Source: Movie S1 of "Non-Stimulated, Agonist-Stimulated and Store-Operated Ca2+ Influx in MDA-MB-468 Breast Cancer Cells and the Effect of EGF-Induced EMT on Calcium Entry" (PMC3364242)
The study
The authors measure calcium entry in cultured human breast cancer cells, before and after EGF-induced epithelial-mesenchymal transition, and test the roles of the channels ORAI1 and TRPC1 using siRNA.

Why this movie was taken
It looks at calcium in individual MDA-MB-468 cells, grown to confluency and given no agonist. Cells are loaded with the dye Fluo-4 AM (greyscale, brighter when cytosolic calcium rises). Single panel, inverted epifluorescence microscope, 40x oil objective. Images were taken every 5 s, for about 120 cycles before and about 120 cycles after adding BAPTA (1.7 mM), which chelates extracellular calcium. The 265 frames suggest the file covers both periods, but this is not stated, and the frame at which BAPTA was added is not marked. Playback is 75x real speed. No clock or scale bar is visible in the first and last frames.

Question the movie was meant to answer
How does cytosolic calcium behave over time in individual unstimulated cells, how do neighbouring cells compare, and does anything change during the recording when extracellular calcium is chelated?

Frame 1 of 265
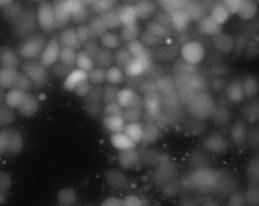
These MDA-MB-468 breast cancer cells are resting without agonist, so any calcium signal must come from their own basal activity. Cells generally hold cytosolic calcium near 100 nM against roughly millimolar calcium outside: plasma-membrane pumps export it and SERCA pumps load the endoplasmic reticulum, offsetting steady leak and entry through channels. ORAI1, which opens when the ER store empties, and TRPC1 are the entry candidates this study tests. Fluo-4 in the cytosol brightens as it binds calcium, and adding BAPTA outside will ask how much of the resting signal depends on entry. A prompt fall would point to continuous influx, while spikes that persist would point to release from stores.

At this moment the cells sit in crowded, mostly rounded clusters around cell-free gaps, so the layer is not evenly confluent here. Neighbours differ clearly: a touching pair at the tip of the central cluster and a cell bordering the large gap are bright, while cells directly beside them are dim. Some may be caught in a calcium rise, but Fluo-4 is not ratiometric, so uneven dye loading, cell thickness and overlapping out-of-focus cells could produce the same differences. Only changes within each cell over time can separate these.

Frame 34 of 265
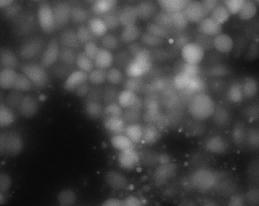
Individual unstimulated cells are raising and lowering cytosolic calcium on their own, each on its own schedule, over about 165 s at one image per 5 s. The round cell on the right is bright at the start, falls within about 15 s, recovers fully by 75 s, falls again by 125 s and reaches its highest level at 160 s, so its calcium rises repeatedly. The cell touching it below peaks earlier, at about 135 s, and the cells below that rise with it at 160 s; that order could reflect local signalling, or coincidence, because a few distant cells also rise in the same 10-15 s. The lowest cell of the central cluster rises too, while the gap-bordering cell dims, so calcium probably contributed to its earlier brightness. Opposite changes in cells that keep their positions argue against drift in focus or dye bleaching.

The bright central pair is also active: its upper cell sinks by about a quarter over the first 80 s and rebounds within 10-15 s, while its lower cell fluctuates only modestly around a high level, which could mean heavy dye loading or sustained high calcium. The transients probably combine IP3-receptor release, clearance by pumps and refilling by entry, but imaging alone cannot separate release from influx. BAPTA has probably not been added yet.

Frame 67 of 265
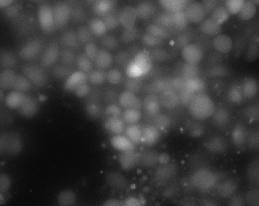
The cells keep generating separate calcium rises without agonist, and some now fire repeatedly but irregularly. Over these 165 s, the round cell on the right loses its rise within about 35 s, jumps back up by 50 s, stays high until about 115 s with small ripples, dips, and peaks briefly again near 150 s. Its successive rises have come about 90 s and then 55 s apart, and one was held for about a minute, so it has no fixed period. Its neighbours below are still high when it first dims and mostly fade afterward, so they are not locked in step. The lowest cell of the central cluster falls within about 55 s and stays low, while a cell at the gap's left edge rises in several jumps.

The lower cell of the bright central pair brightens to a peak near 95 s, dips slightly and rises again, so calcium modulates its signal over a high baseline.

Repeated rises fit cycles of IP3-receptor release and SERCA reuptake, with entry probably replacing exported calcium, but pulsatile influx remains possible. No field-wide fall suggests BAPTA's arrival.

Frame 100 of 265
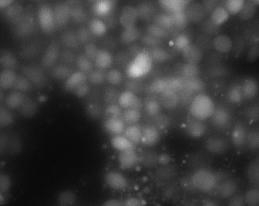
The cells are still firing separate calcium transients without agonist, and one completes its course here. A cell on the right flank of the central cluster begins to brighten within 10 s, peaks at about 50 s, drops to a shoulder that lasts until about 105 s, then falls to baseline by about 145 s, while most neighbours change little. A peak followed by a shoulder fits a burst of calcium into the cytosol, probably IP3-receptor release, with entry or a second release holding the level up until SERCA and plasma-membrane pumps clear it.

A small cell to the right of the bright central pair fires twice, peaking at about 45 and 155 s with a return to baseline between. The cell at the large gap's left edge falls, and one beyond the cluster's tip rises within the last 20 s. The upper-right round cell that fired repeatedly before gives one more rise near 65 s and then goes quiet, while a different, larger round cell lower on the right climbs to a peak near 120 s, so neighbours only a few cell widths apart move in opposite directions.

The upper part of the central pair also brightens. A single blank frame near 115 s is a dropped exposure, with the cells unchanged on either side. With rises and falls coexisting, no BAPTA effect is evident.

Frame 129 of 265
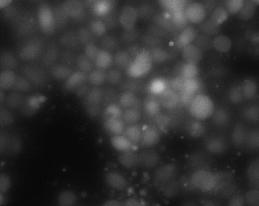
The cells have probably just met BAPTA, and a field-wide loss of signal begins. Over the first 105 s the activity continues much as before. Then, within one 5 s step about 605 s into the recording and close to the expected 120th cycle, loose debris is rearranged as if fluid were added, and the faint signal of the cell-free gap drops by roughly a tenth, as chelation or dilution of dye in the medium would cause.

Over the next 35 s the lower cell of the bright central pair loses about a quarter of its signal, so much of its persistent brightness was raised calcium rather than dye loading alone, and a typical cell falls by about 15%. Loss of entry while pumps keep exporting calcium explains this best; cell outlines stay as sharp as before, which argues against defocus.

Some cells do the opposite. A few rise within about 20 s of the addition, including one left of the pair that had been quiet and nearly doubles, perhaps through fluid shear or by coincidence. A cell just beyond the pair starts to rise about 10 s after the addition and is the brightest by the end, others near the upper right rise, and the large round cell stays bright. If BAPTA is present, these new rises favour store release, which can continue until stores run down.

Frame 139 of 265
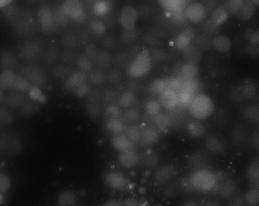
The cells lose calcium signal across almost the whole layer, about 35-85 s after the probable BAPTA addition. A typical cell drops from about 85% to about two thirds of its level just before the addition, and nearly four in five are now more than a fifth below it. The layer is falling by more than a quarter per minute, against roughly 2% per minute early in the recording, so bleaching cannot explain it; the likeliest cause is that pumps keep exporting calcium that entry no longer replaces. The large round cell, which had held out, now dims too.

Brief transients still break through. The cell just beyond the central pair stays bright for about 15 s, then falls sharply and merges into its neighbours' brightness by about 45 s, while a cell at the right of the same group peaks within 5 s and fades alongside it. If BAPTA is present, these pulses probably reflect store release, with the fast fall coming from SERCA and plasma-membrane pumps working with little entry to oppose them. They are shorter than the transient I followed earlier, but two cells cannot show that lost influx caused this. A cell at the lower tip of the cluster rises slightly by about 25 s and one at the lower right more gradually.

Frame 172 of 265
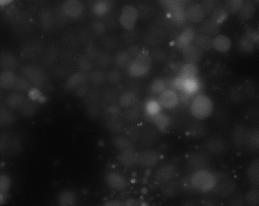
About four minutes after the probable BAPTA addition, most of the layer has settled to a new low calcium level while a few cells still fire strongly. The field-wide fall slows and is about nine-tenths complete some 200 s after the addition, leaving a typical cell at half its earlier signal. The chain of cells beside the gap fades almost into the background, and both cells of the central pair end low. A fall that levels off fits cytosolic calcium moving to a new balance between export and a small remaining supply, better than steady bleaching does.

Against that decline, a small round cell at the left of the right-hand group rises within 35 s, peaks at about 55 s, drops nearly to its starting level by 90 s, then fires again by about 125 s and stays raised. A cell at the group's top spikes at 60 s, loses most of it within 20 s and fades slowly; the one below it jumps within 10 s at about 125 s and peaks at 145 s. Isolated cells elsewhere also give single or paired spikes, while the large round cell sinks by a quarter with one small rise. If BAPTA is present, these rises probably draw on stores; repeated spikes, rather than a plateau that would need entry, explain the small cell's prolonged signal at first.

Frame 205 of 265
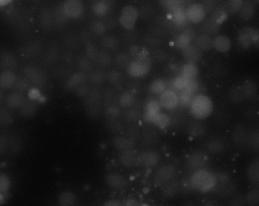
The cells' strongest calcium signals run down over this interval, about seven minutes after the probable BAPTA addition, yet new and mostly weaker rises keep appearing. In the right-hand group, the small cell that had already fired twice dips at 25-30 s, recovers by 45-50 s, then falls steeply by 85 s and is low by 110 s, so its third rise is its smallest. The group's brightest cell drops between 25 and 55 s; a neighbour below it peaks near 85 s and another above near 125 s, without a clear travelling wave.

If BAPTA is present, these rises probably draw on ER stores, and the smaller peaks could mean stores are emptying without ORAI1- or TRPC1-mediated refilling. In RBL mast cells, agonist-driven calcium oscillations likewise run down without external calcium or after ORAI1 or STIM1 knockdown (PMC4705955). Here different cells are peaking, however, so their brightness cannot prove this. The layer's average level hardly changes, so the fall in resting signal is essentially finished. A round cell near the upper right also rises, the large round cell brightens modestly toward the end, so its signal is not simply fixed dye loading, and a cell between two small ones at the group's left edge begins to fire in the last 10 s.

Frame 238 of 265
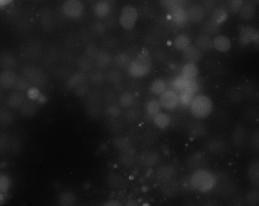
Single cells can still produce strong calcium rises nearly ten minutes after the probable BAPTA addition, though most of the layer stays low. An isolated round cell at the upper right is dim at the start, outshines the other cells at about 30 s, falls most of the way by 65 s, gives a second, smaller rise at 80-90 s and returns to baseline by 115 s. If BAPTA is present, this cell probably still had a releasable ER store, so store emptying would apply only to some cells. BAPTA at 1.7 mM might also leave enough external calcium for partial refilling.

In the right-hand group, the cell at the left edge finishes the pulse it had begun, and two small cells beside it peak at about 50 and 70 s and fade by 110 s. In the central clump a rise starts in the lowest cell at about 65-70 s and adjoining cells brighten within the next 5-10 s; this could be local spread from cell to cell, though out-of-focus overlap could mimic it. The clump dips at 110 s and is high again by 140 s, so repeated release and reuptake remain plausible. The large round cell peaks at 110 s, while the clump is dim; that opposition argues against focus or illumination. Beyond the clump, neighbours still show no common rhythm.

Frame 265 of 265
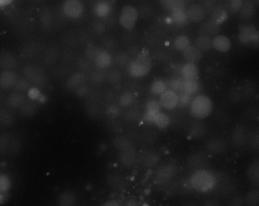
Single cells can still fire repeatedly about 12 minutes after the probable BAPTA addition. At the left edge of the right-hand group, the cell between two small neighbours, which also fired at the start of the previous interval, brightens by 25 s, peaks near 35 s and is back at baseline by about 70 s. It fires again, peaking at about 120 s, and is declining at the end, while the two neighbours barely change. Pulses about 195 s and then 85 s apart fit IP3-receptor release followed by SERCA reuptake, which would return calcium to the store for reuse. MDA-MB-468 cells carry EGFR, and EGF makes them release calcium (PMC8034102), so basal receptor signalling could supply the IP3.

The central clump loses its high signal over about 40 s and stays low. Left of the central pair, the nearly invisible cell that had jumped when fluid was probably added gives a small rise at 10 s and a larger one in the last 30 s, its first clear signals since then.

Overall, calcium entry probably supports most of the sustained signal and the usual frequency of transients, but is not needed for every transient. The unmarked addition, residual external calcium and lack of a vehicle control limit that conclusion, and these images cannot assign entry to ORAI1 or TRPC1.

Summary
MDA-MB-468 cells without agonist raise and lower cytosolic calcium on their own, each on its own schedule. For about the first 10 min, rises and falls coexist among neighbours, single cells repeat at irregular intervals of roughly 1-2 min, and the layer as a whole dims only slowly, by under 2% per minute early on. Release through IP3 receptors, reuptake by SERCA, export by plasma-membrane pumps and refilling by entry could together produce this, but the movie shows only the resulting Fluo-4 signal.

At about 605 s, debris shifts within one 5 s step and the medium's faint signal drops, so BAPTA was probably added then. The layer starts to fall within seconds, by more than a quarter per minute at its steepest; a typical cell is halfway down after about a minute, and the layer levels off by about 200 s at roughly half its earlier signal. Nearly every cell takes part, including the bright central pair and, later, the large round cell. Transients become several times rarer, but right-hand cells and isolated cells keep producing them until the end at 22 min. Entry probably supports the resting level and the usual frequency of transients, while stores probably supply the persisting ones.

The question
The movie answers most of this. It clearly shows spontaneous, cell-specific calcium changes (frames 1-121); the cells that rise together at any moment are no more numerous than independent firing would give. A change around the probable BAPTA addition is clear: the field-wide fall starts at frame 122, is at least ten times faster than the early drift, and plateaus by about frame 162 with cells still in focus, so bleaching and focus do not explain it. Activity nevertheless continues: an isolated cell peaks strongly between frames 205 and 238, and another fires at frames 206, 245 and 262. Influx is therefore probably not required for every transient. The unmarked addition, possible residual calcium, a non-ratiometric dye and no vehicle control keep the cause an inference. ORAI1 and TRPC1 cannot be separated here.

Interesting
First, one cell pulses three times, at intervals of about 195 and 85 s, between 7 and 12 min after the probable chelation. It may recycle calcium through its ER. I am confident of the pulses, moderately of the source. Blocking SERCA with thapsigargin, or IP3 production with a phospholipase C inhibitor, while measuring external and ER calcium would test this.

Second, late activity is concentrated in the right-hand group, with a few isolated cells elsewhere, while cells beside the large gap go quiet. Store content, channel levels or paracrine ATP might differ locally, but dye retention could mislead; confidence is low to moderate. A ratiometric dye, apyrase and spatial correlation across many fields would help.

Third, several cells, one of them quiet beforehand, brighten within about 20 s of the debris shift. Fluid shear could open mechanosensitive channels or release ATP; confidence is low because similar numbers of cells sometimes rise together spontaneously. Vehicle-only additions with controlled flow, with and without PIEZO1 knockdown or apyrase, would separate these.

